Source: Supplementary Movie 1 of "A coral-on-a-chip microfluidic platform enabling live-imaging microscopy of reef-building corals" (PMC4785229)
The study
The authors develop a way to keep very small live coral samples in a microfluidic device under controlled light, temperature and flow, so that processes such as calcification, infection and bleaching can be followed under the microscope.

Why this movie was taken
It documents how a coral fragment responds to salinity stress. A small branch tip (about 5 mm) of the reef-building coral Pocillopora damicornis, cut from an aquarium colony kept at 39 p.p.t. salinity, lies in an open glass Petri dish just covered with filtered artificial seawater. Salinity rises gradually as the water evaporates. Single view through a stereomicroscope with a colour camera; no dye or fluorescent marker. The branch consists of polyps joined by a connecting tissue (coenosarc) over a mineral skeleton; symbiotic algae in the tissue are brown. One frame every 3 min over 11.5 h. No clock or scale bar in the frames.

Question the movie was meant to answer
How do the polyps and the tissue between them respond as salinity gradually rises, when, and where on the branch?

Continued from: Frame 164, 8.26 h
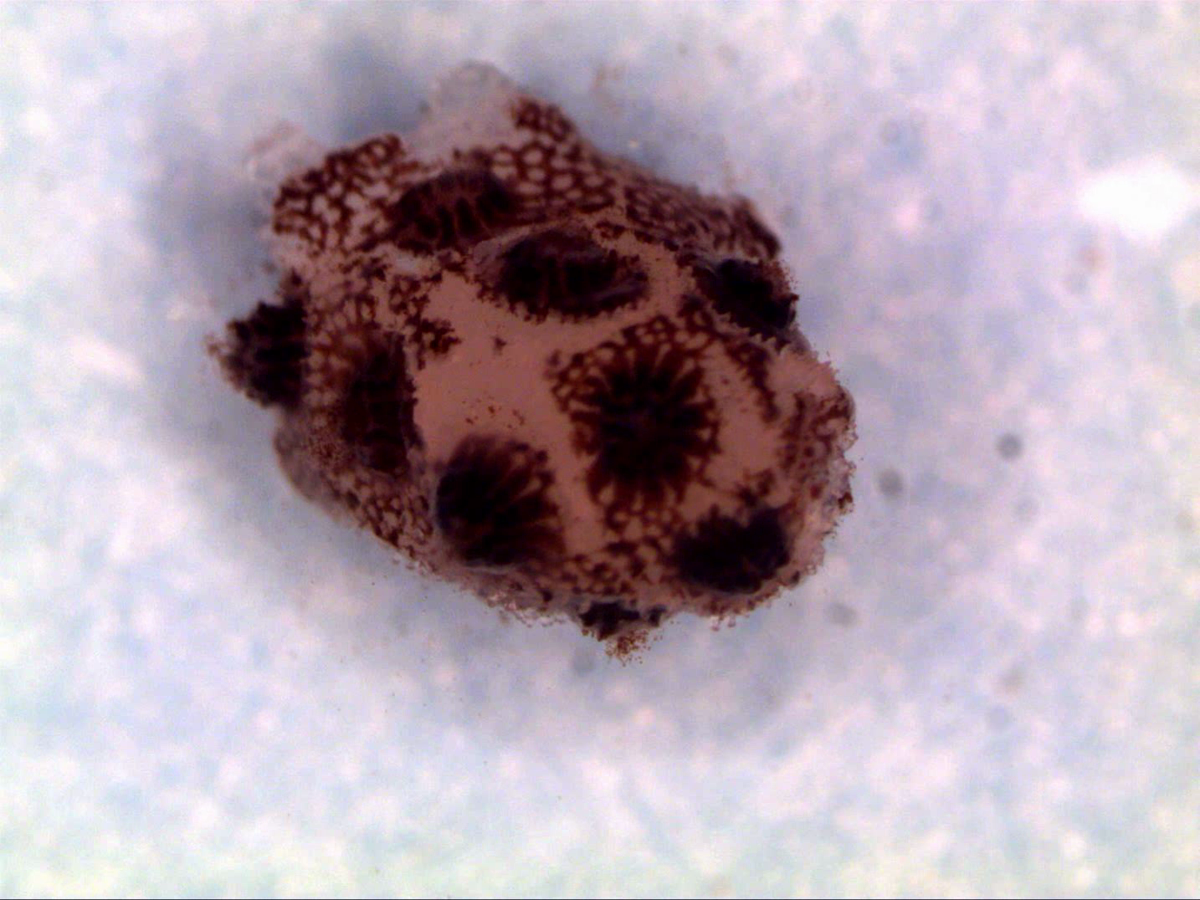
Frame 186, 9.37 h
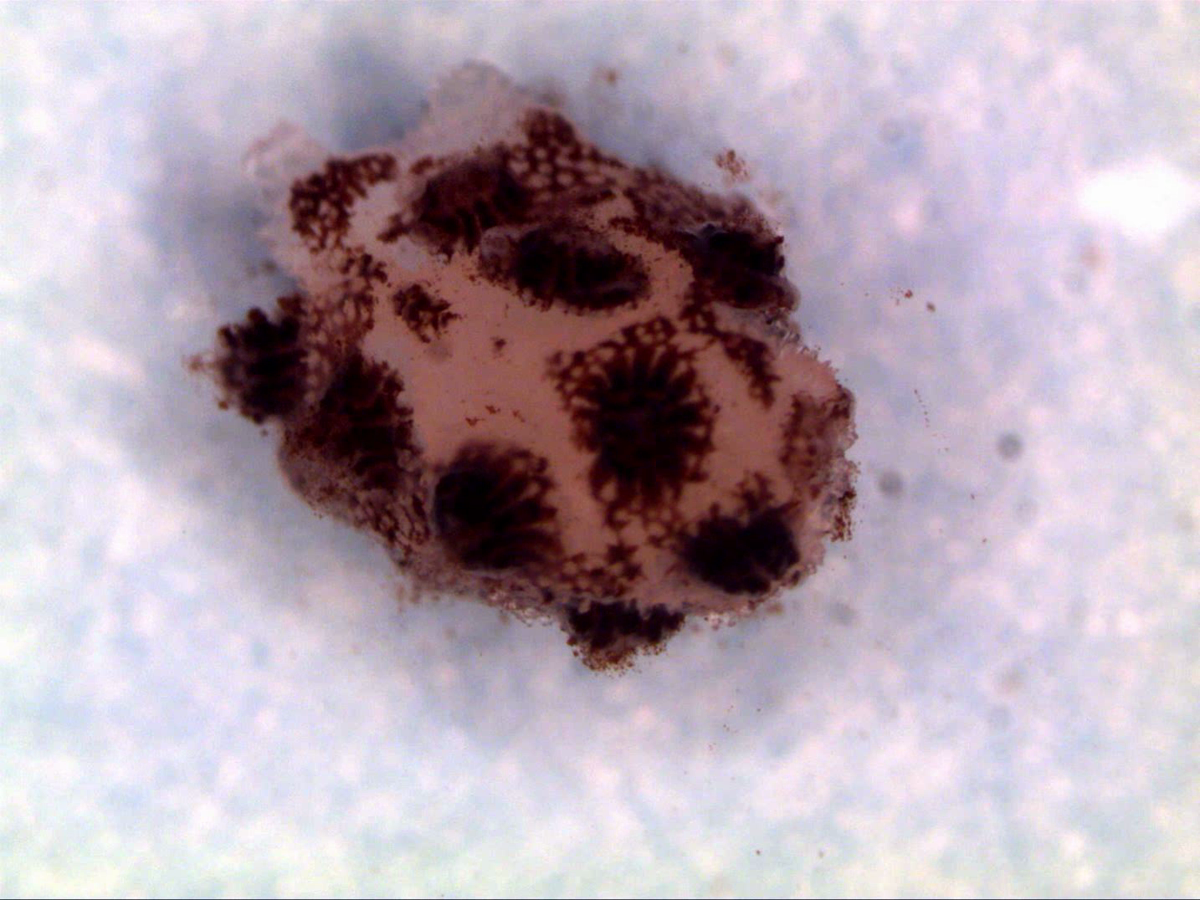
The polyps at the colony's margins now loosen from their rims, while the cleared centre changes little. The flank polyp draws up from the lower edge of its cup between about 8.5 and 8.8 h, leaving a smooth free border above a pale, knobbly strip that is probably bare skeleton; one strand still joins it to the face-on polyp's mesh. At the lower edge, the dark body already there widens by more than half between 8.7 and 8.9 h and then holds steady, its tassel of granules still attached. Both changes come as short steps after slow growth, as if remaining anchors or strands of coenosarc failed in turn. The side polyp projects further and shows clear radial ribs, so its body plan survives even as its attachment seems to narrow; none has visibly detached.

Near the upper lobe, the mesh draws back and a pale gap isolates it from the uppermost polyp. One brown island beside the cleared area loses its strands and compacts by 9.37 h, although no polyp is visible within it. Coenosarc fragments can therefore probably contract by themselves, without a polyp pulling on them.

Particles and small clumps reach the water on the far flank, consistent with shed algae-bearing tissue. The face-on polyp stays flat and keeps its inner mesh, so bail-out remains unsynchronised; local tissue attachment may set the timing as much as salinity.

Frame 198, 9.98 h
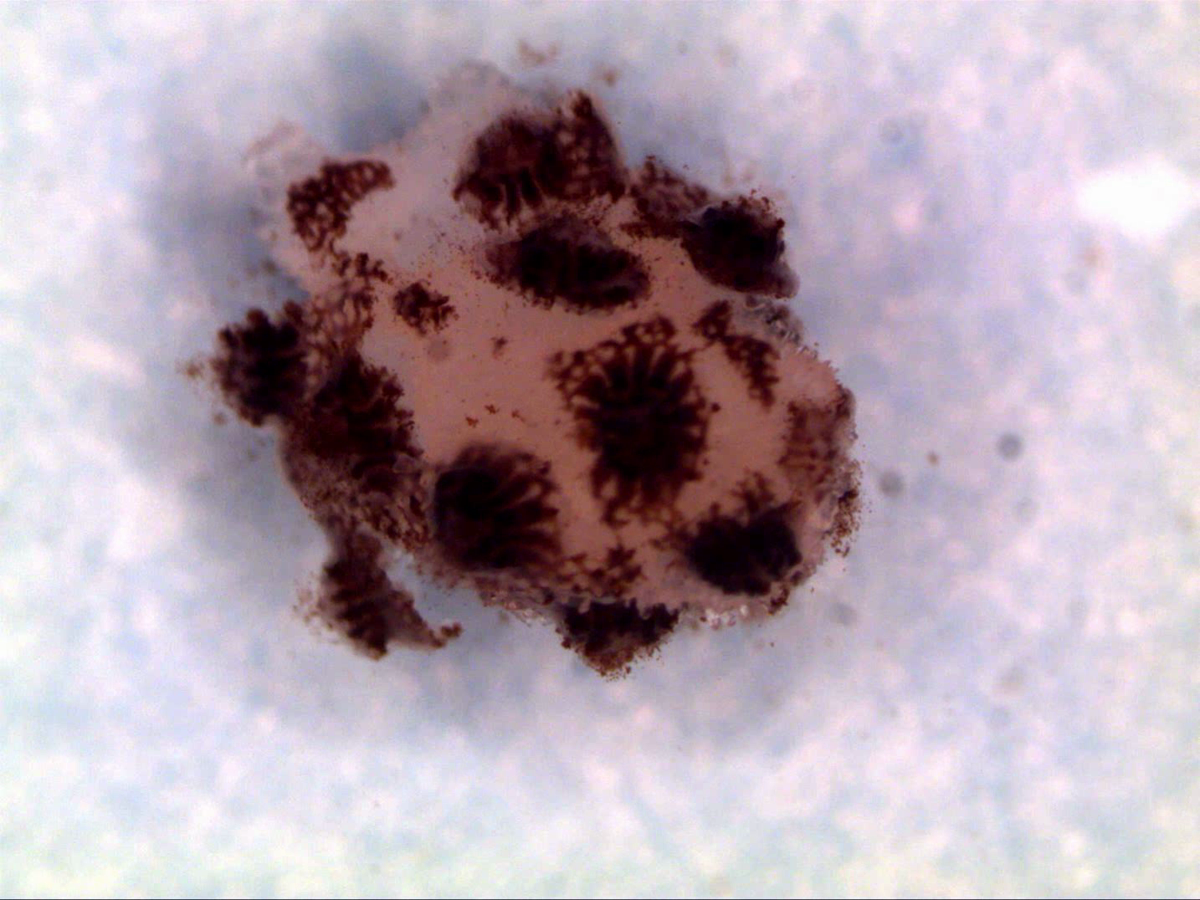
Polyps now begin to leave their original positions, so the colony moves from rounding up to actual lifting. At the margin below the side polyp, a row of dark ribs creeps into view from about 9.6 h; between 9.78 and 9.88 h it opens out and a ribbed, algae-rich flap hangs free on a narrow neck, shedding particles. It is probably a polyp with attached coenosarc. Slow creep followed by opening within six minutes suggests that tissue loosened on the underside until its last hold gave way, by contraction, by its own weight, or both.

The uppermost polyp moves more gradually, mainly after 9.68 h: it shifts away from its former site, leaving pale surface, while its attached mesh folds up and narrows where it meets the flank polyp's mesh. Coenosarc can therefore peel off with a polyp as well as tear away from it. The flank polyp loses its strand to the face-on polyp's mesh by about 9.68 h, so its whole smooth lower edge is now free.

The face-on polyp remains in place. Dense pigment persists even in lifting tissue, so separation still precedes any visible bleaching.

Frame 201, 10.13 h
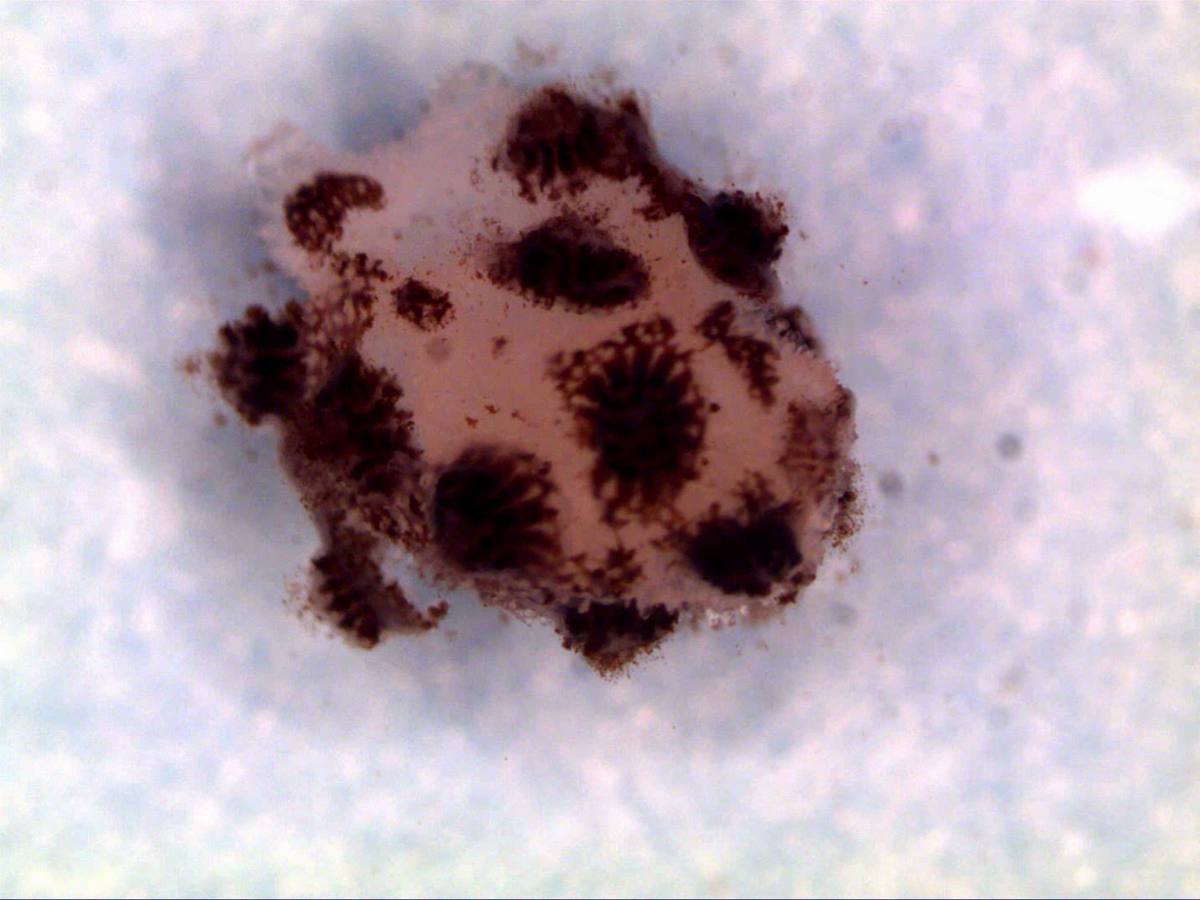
The uppermost polyp is peeling sideways off its skeletal site while still tethered to tissue. Over nine minutes it moves steadily toward the flank polyp, keeping its dark ribs and leaving loose flecks on the pale surface behind. Its attached coenosarc folds into a dense strand that meets the flank polyp's tissue; the two are probably still joined, though they could simply overlap. The flank polyp narrows and turns slightly as the strand gathers, so a shared contracting sheet could be pulling on both. Just below it, a dark nub begins to show over the pale rim, probably tissue loosening on the hidden side. Fine particles drift off nearby, probably shed cells or algae.

The mesh island on the upper lobe curls into a smoother, thicker arc, supporting contraction of coenosarc without a polyp pulling on it. The hanging flap draws up toward the branch, by contraction or swinging on its neck. The face-on polyp stays put, so failing attachment remains local, and no polyp has visibly floated free.

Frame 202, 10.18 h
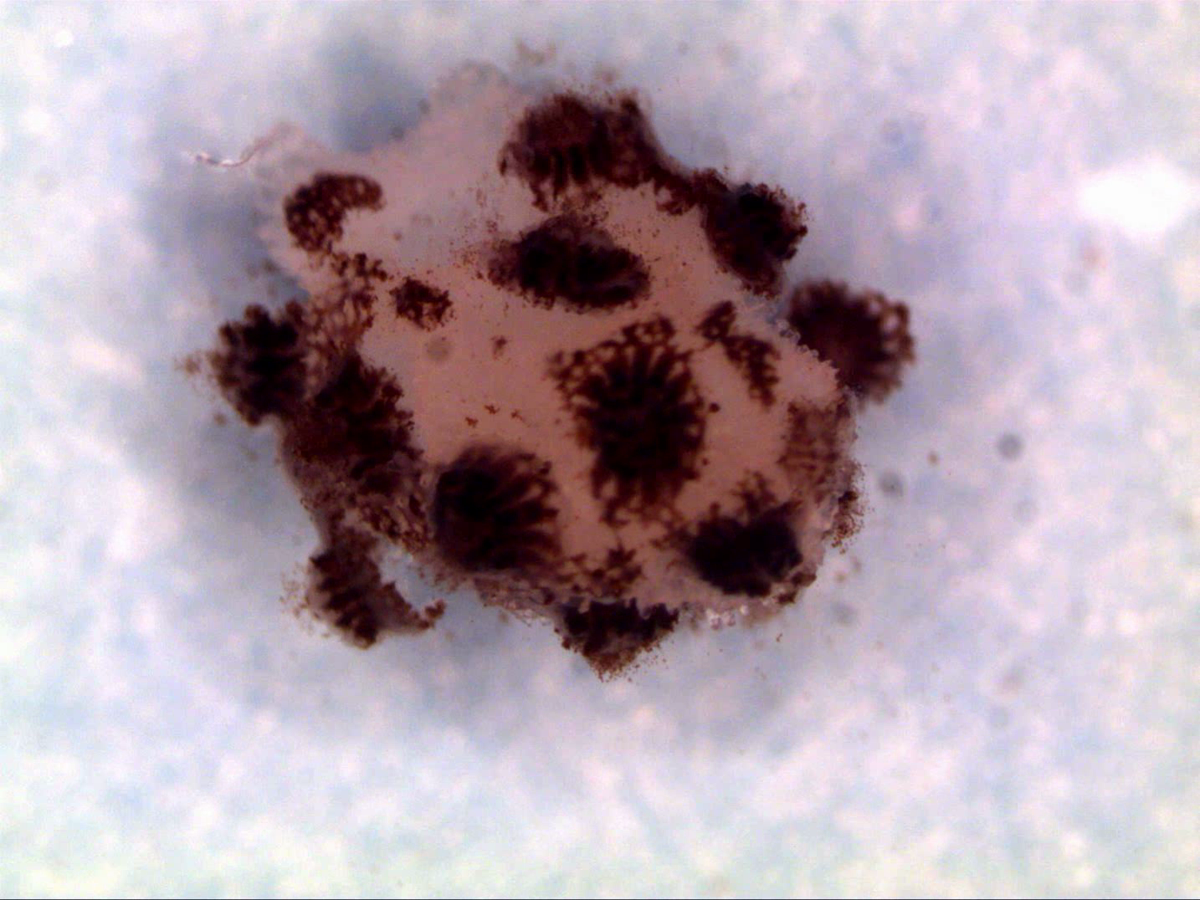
Another polyp swings out from the hidden flank or underside, the fullest view yet of a polyp off its original site. Within three minutes, a round, algae-rich disc with radial ribs and a fringe of coenosarc mesh appears beside the branch, below the flank polyp. The dark nub seen along that edge is gone, leaving a pale, knobbly rim, probably bare skeletal spinules. The disc is blurred and partly behind the rim, so it probably lies deeper and may still be tethered out of view; its appearance alone does not show release.

As with the hanging flap, the sudden move suggests that slow loosening ended when an attachment gave way, perhaps helped by gravity. Its intact radial plan and dense algae fit bail-out better than disintegration.

The flank polyp also shifts outward, its strand still meeting the uppermost polyp's tissue, while the face-on polyp stays put. A pale thread lies beside the far upper lobe, possibly mucus or debris; no tissue is seen peeling there.

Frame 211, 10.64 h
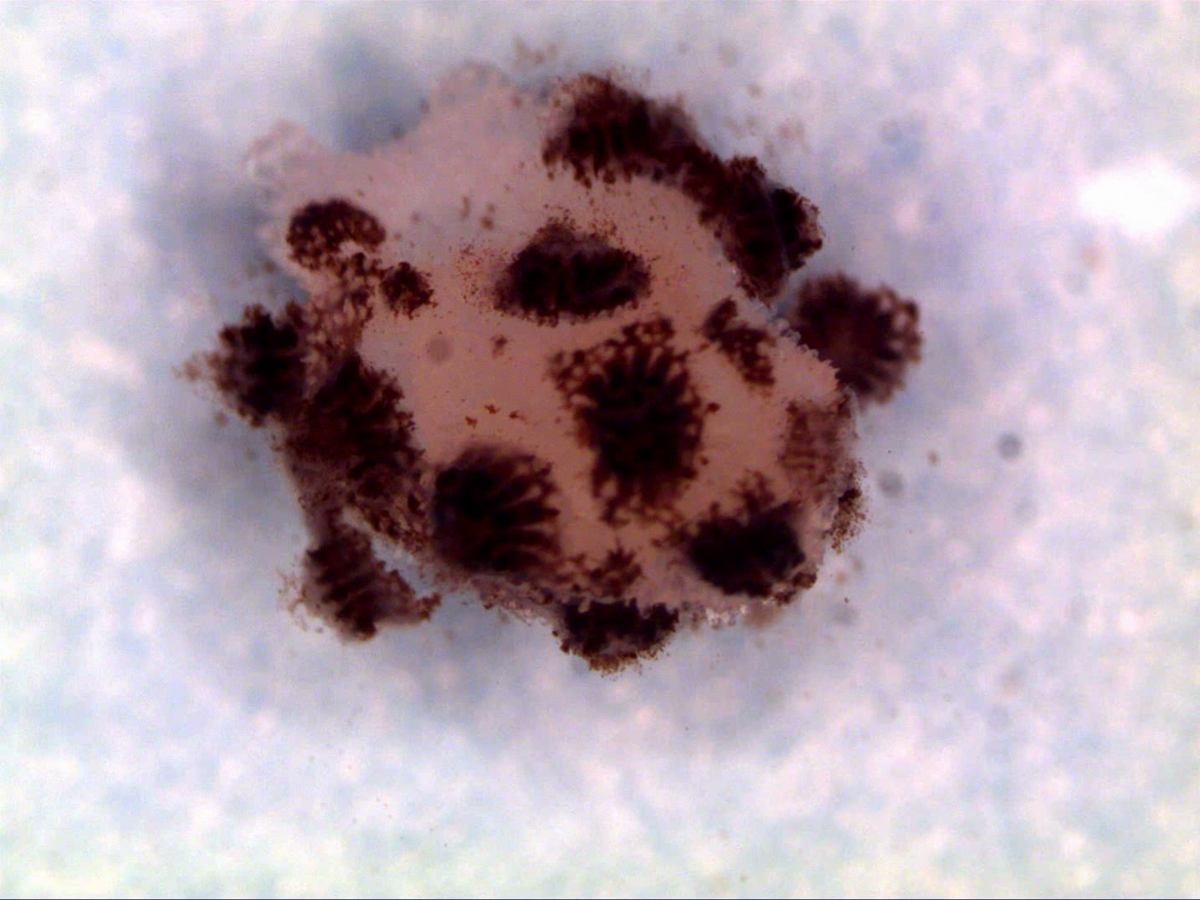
The uppermost polyp keeps peeling toward the flank polyp, mostly by about 10.33 h and then slowly, while the strand between them shortens and thickens into a continuous band. The two stay linked as the band gathers, which strengthens the case for a shared contracting coenosarc sheet over simple overlap. The flank polyp shifts outward only slightly, so its own attachment probably resists the pull.

The obliquely viewed polyp rounds up further: its hazy trailing edge draws in and a beaded, algae-rich rim sharpens along its lower side, leaving loose flecks. Probably its coenosarc fringe is contracting and freeing itself from the skeleton. The upper-lobe arc curls more tightly, and the nearby island is drawn toward its mesh.

The ribbed disc barely moves for almost half an hour, so it is probably still tethered or resting against the branch. A similar pale thread lies far from the lobe at 10.23 h and is then gone, so the earlier one was probably drifting material. The face-on polyp still holds.

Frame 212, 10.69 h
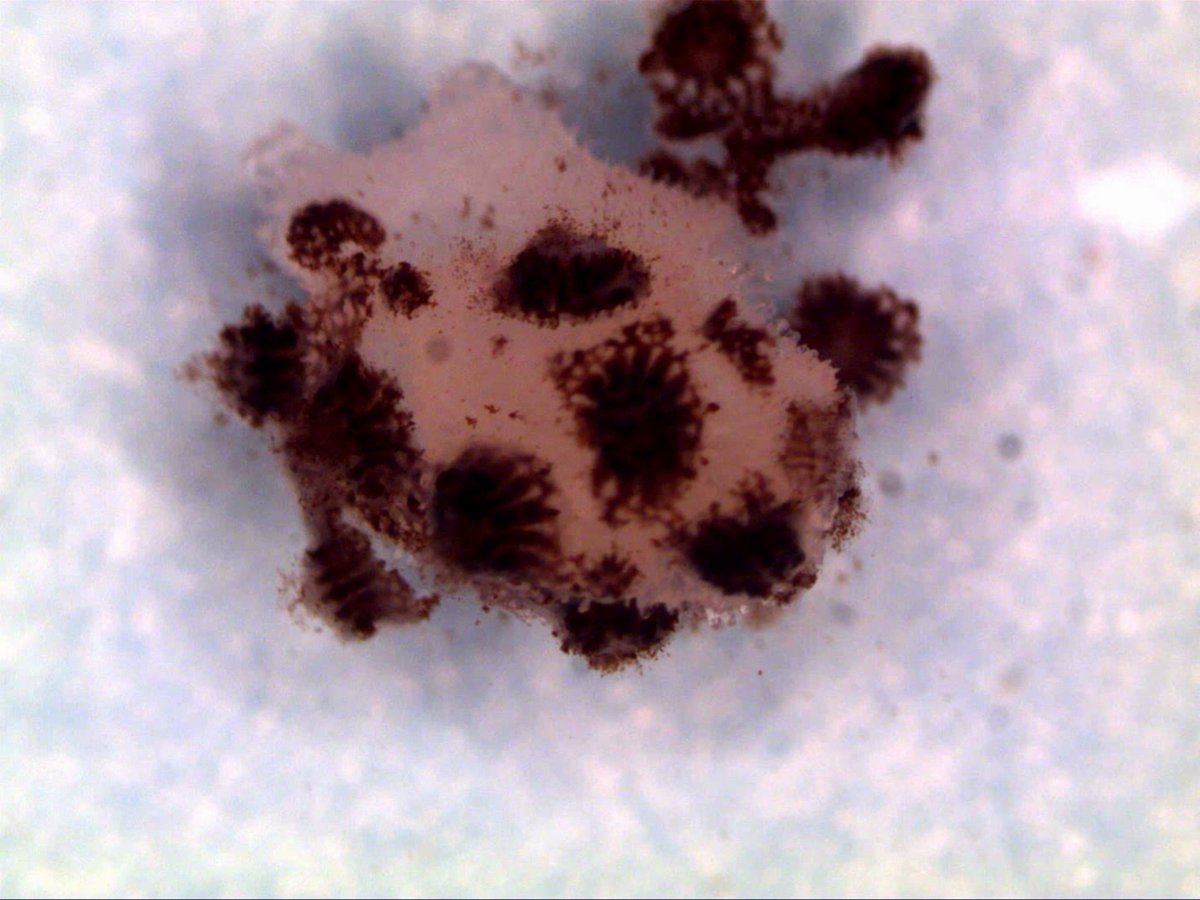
The uppermost and flank polyps come off the skeleton together, as one raft of tissue. Within three minutes both leave their sites, and two rounded, algae-rich bodies now lie beyond the branch edge, joined by a narrow strand of coenosarc mesh with a stubby arm. This rules out the simple overlap I considered earlier: the gathered band physically connected them. Here tissue-to-skeleton attachment failed before the coenosarc between the polyps did, so bail-out need not release single polyps. In corals, desmocytes anchor the tissue to the skeleton, and their bonds are a likely point of failure.

The slow peeling probably stored tension until the last anchors gave way, with drift then carrying the raft off. A dark strip and the arm still lie close to the skeletal edge, so a residual tether is possible.

The vacated rim is pale and toothed, consistent with bare skeletal spinules. The face-on polyp, oblique polyp and ribbed disc stay put, so release remains local.

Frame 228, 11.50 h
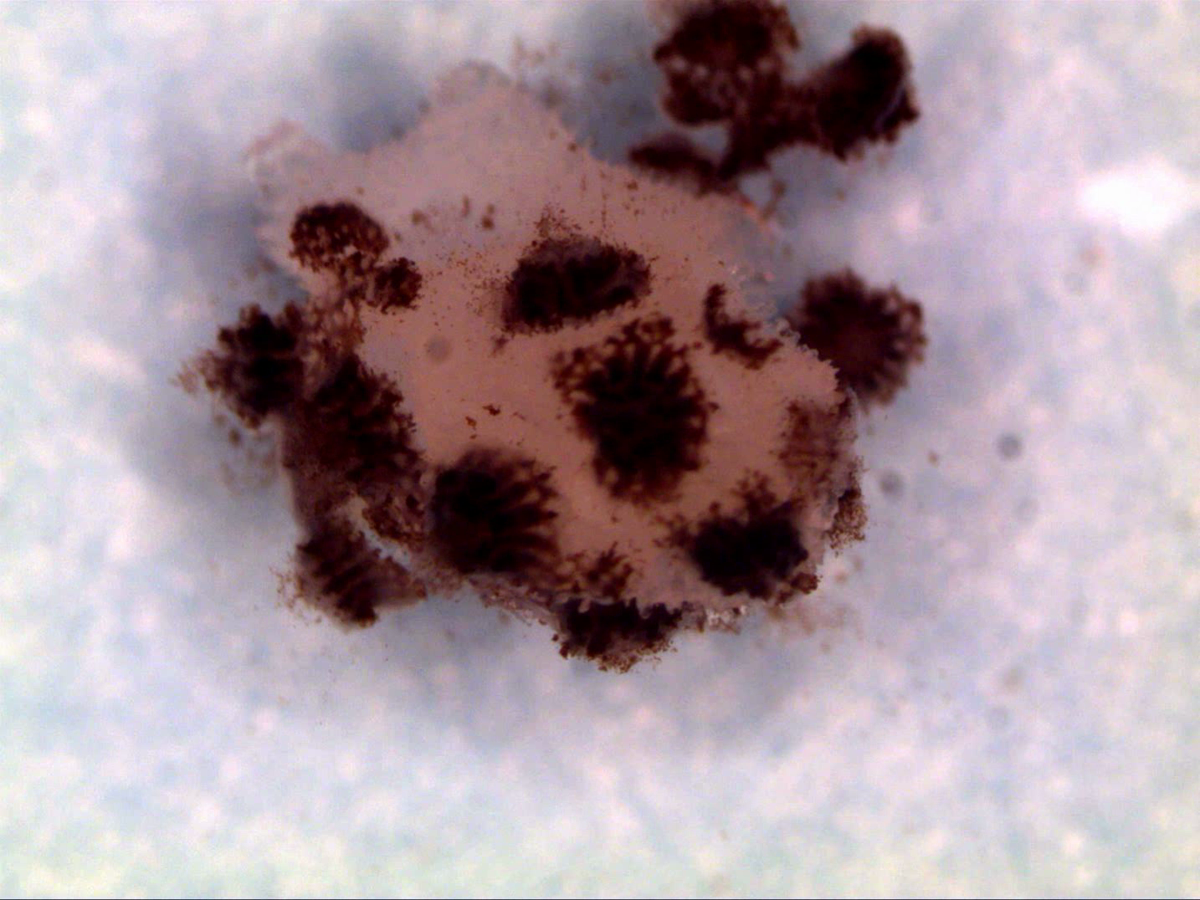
The freed tissue tightens for a few minutes and then stays put, probably still held. By 10.84 h the raft has pulled in its stubby arm and its two polyps are about a tenth closer; after that their spacing hardly changes, although the strip near the rim thickens, smooths and stays joined to the bridge. From about 11.1 h a fine pale strand can be seen running from the base of the bridge to the skeletal edge. With the raft still beside the branch after 48 min, this makes a tether of tissue or mucus, or contact with the dish, more likely than the free drift I suggested. An early, brief contraction fits recoil of a stretched sheet as well as active pulling.

The face-on polyp, the slowest to respond, gathers its lower mesh strands, mainly after 11.1 h, and becomes rounder, probably an early step toward bail-out, though it keeps its place. The coenosarc island beside it holds its shape until 11.35 h, then curls into a crescent by 11.50 h, as if a last anchor to the skeleton failed under stored tension.

The ribbed disc barely moves. At 11.5 h several polyps still sit on largely cleared skeleton, and dense algae persist in lifted and attached polyps alike: the colony's connections have failed before any visible bleaching. Pigment alone cannot show that the polyps remain viable.

